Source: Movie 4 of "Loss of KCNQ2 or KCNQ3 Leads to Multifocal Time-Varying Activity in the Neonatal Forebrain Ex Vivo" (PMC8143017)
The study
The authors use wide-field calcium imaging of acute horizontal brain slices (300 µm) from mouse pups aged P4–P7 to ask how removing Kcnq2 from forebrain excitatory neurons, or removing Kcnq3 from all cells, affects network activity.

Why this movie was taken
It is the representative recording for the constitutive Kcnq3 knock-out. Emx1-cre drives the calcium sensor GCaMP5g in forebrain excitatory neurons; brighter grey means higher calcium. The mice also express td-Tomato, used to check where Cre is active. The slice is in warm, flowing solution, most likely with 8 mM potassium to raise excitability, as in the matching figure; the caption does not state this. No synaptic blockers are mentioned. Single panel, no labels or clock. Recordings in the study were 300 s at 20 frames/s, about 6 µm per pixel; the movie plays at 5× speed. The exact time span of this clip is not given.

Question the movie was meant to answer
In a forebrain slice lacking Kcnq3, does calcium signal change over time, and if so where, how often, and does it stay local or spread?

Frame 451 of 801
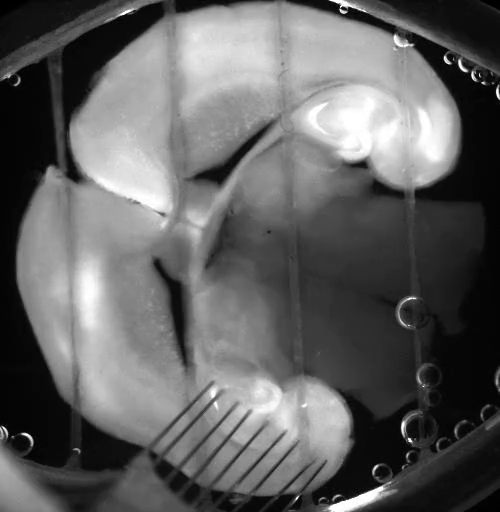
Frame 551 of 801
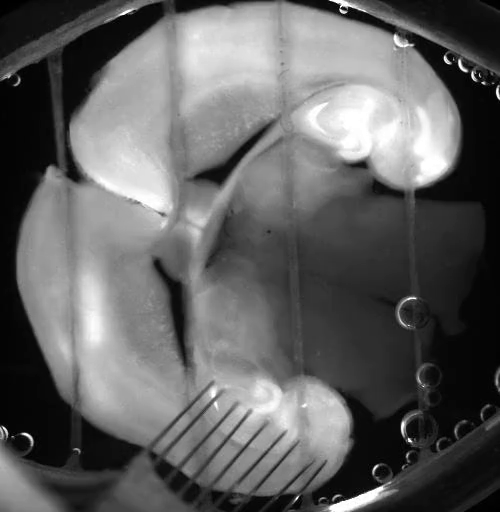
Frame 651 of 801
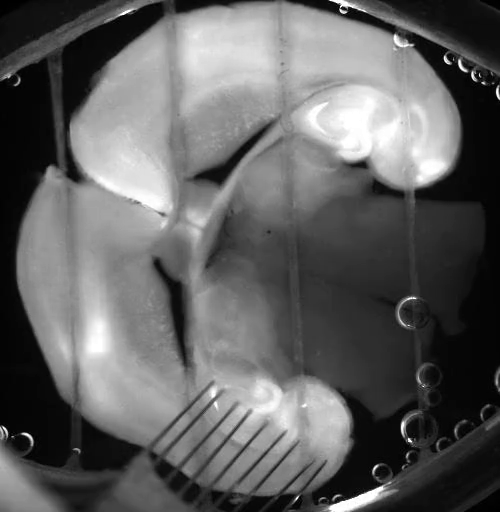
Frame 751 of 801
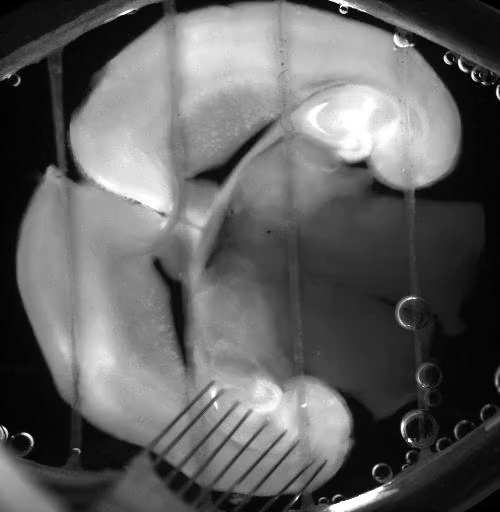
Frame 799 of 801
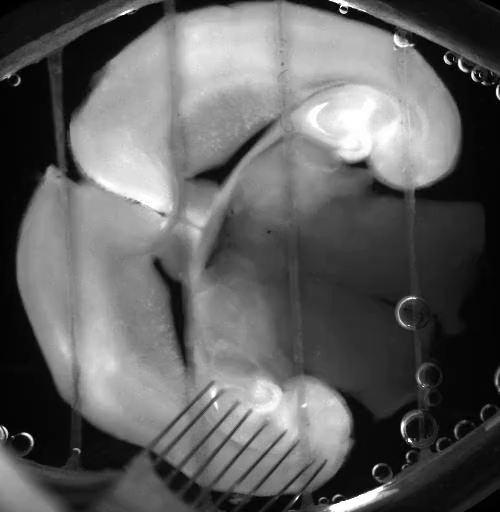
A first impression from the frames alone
The travelling focus changes from smooth sustained calcium to rhythmic flares that slow with time. Seen: no clear pulsing for over 400 frames, ripples near 451, distinct flares every 16–18 frames from about 509, then 16–20, and about 22 at the end, with deep troughs such as 751. Known: seizures often pass from tonic to clonic firing and slow before ending. Inference: the moving zone may go through a tonic-to-clonic change of its own while it travels, so travel does not depend on the rhythm. A calcium plateau that hides fast early firing is an alternative.

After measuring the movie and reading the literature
A creeping calcium focus starts pulsing late
In one newborn mouse brain slice lacking Kcnq3, a bright patch of nerve-cell calcium creeps along the cortex glowing steadily and later flashes rhythmically, but whether the patch itself changed or it simply entered cortex that flashes more readily cannot be told.

First, what went against the idea. The test that should separate a change in time from a change in place did not favour time: across 112 site-by-time cells, position on the cortex predicts pulsing (weight 0.74) and time adds almost nothing (0.02), although the two are strongly entangled because the focus passes only once. The deciding tests, an electrode in the path or a second pass over the same cortex, cannot be run on this movie.

What is seen is sound, for one focus in one slice. A bright calcium zone creeps from frontal towards lateral cortex without a break, smooth at first and beaded late. Sixteen flares run from frame 509 to 787, and the dip between them deepens from 9% to 53% of the peak. The middle smooth phase, frames 225-325, is unclipped. A rhythm injected there is found in 12 of 12 trials when 3% deep or more, so flares like the later ones were absent then. The one gap is video compression, which might hide something fainter.

Two parts of the first reading are softened. Onset is gradual, with bumps from about frame 380. The flares do not steadily slow: without the last two intervals the trend vanishes. Convincing slowing belongs to a separate posterior event, which runs through spikes, plateau, fast ripple and slowing ripple.

So two explanations stand nearly level. The focus may pass from sustained to synchronised bursting, as seizures do; four of four mid-path sites pulse more after frame 500, though two of them had pulsed as much earlier. Or lateral cortex may simply flash more readily than frontal. Firing pattern, mechanism and any role of Kcnq3 are untested. Travel goes on with and without visible flares; that is all that can be said about its independence from rhythm.

The pattern does not firmly repeat. In Movie 3 one of two fronts drifts towards flaring, not significantly; in Movie 2 neither of two does, though clipping weakens that test; the control has no travelling focus.

The paper plots combs riding on calcium humps in fixed regions but the passages read describe no change within a migrating focus. Tonic-to-clonic change with slow spread is well known, as is a slow calcium source emitting faster spikes. What remains new is a single under-described example in neonatal Kcnq3-null cortex.

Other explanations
1) Place, not time (about 40%): lateral cortex pulses more readily than frontal. FOR: joint site weight 0.74 against 0.02; late sites (y 340-370) pulse 13-32% around their own peak and early sites (y 200-290) 1-4%. AGAINST: sites y 280-310 join the first flares more strongly than just before. Pulsing at the leading edge only is a variant: within-time site gradient rho 0.9-1.0 from frame 501 on, but the earlier edge did not pulse.
2) Calcium or indicator plateau hiding fast firing (about 10%). FOR: bursts faster than about 4 frames would be smoothed. AGAINST: 4-8 frame ripples are resolved elsewhere. This is also what tonic firing would look like.
3) Video artefact (about 5%). FOR: refresh steps near 250, 500, 750; first regular flare at 509. AGAINST: bumps precede 500; posterior ripples of many grey levels precede 500; late flares are 20-40 grey.
4) Light or drive from the posterior seizure: not supported, r -0.04 and different periods.
5) Spreading depolarisation: could underlie travel, would not by itself flare (inference, untested).

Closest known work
Nearest opened: PMC7089769 (passages): tonic-to-clonic transition, slow territory advance and pre-termination slowing in model and patients. Same sequence; here the zone moves on and clears behind. PMC5784157 (passages): slow calcium/voltage source in 4-AP hippocampus emits fast spikes and outlives NMDA block; mean 4 mm/s, hippocampus. PMC4471369 (passages): calcium through tonic and clonic phases in low-Mg hippocampus, not described as travelling. PMC8143017 (source, opened): combs on calcium humps plotted for fixed regions. What is left as new: a moving focus in neonatal Kcnq3-null neocortex that is smooth first and flaring later, n=1. Abstract only: PMC4820627, PMC8797236, PMC5550430, PMC9377802. Searches: checks.

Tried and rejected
Saturation as the cause of the mid smooth phase (rejected for 185-360; frames 1-120 undecided). Posterior drive (r -0.04). Flares travelling along the focus (lag 0 at 2-frame resolution). Steady slowing of flares (fails without the last two intervals). Time switch at every site (not found). Firm repeat in Movies 2 or 3 (not found). Compression loss of faint ripples could not be tested. Frame interval not fixed: native 20 frames/s would make flares about 1 per s, but frame counts also allow decimation. Movie 2 decoded every third frame, the others every second.

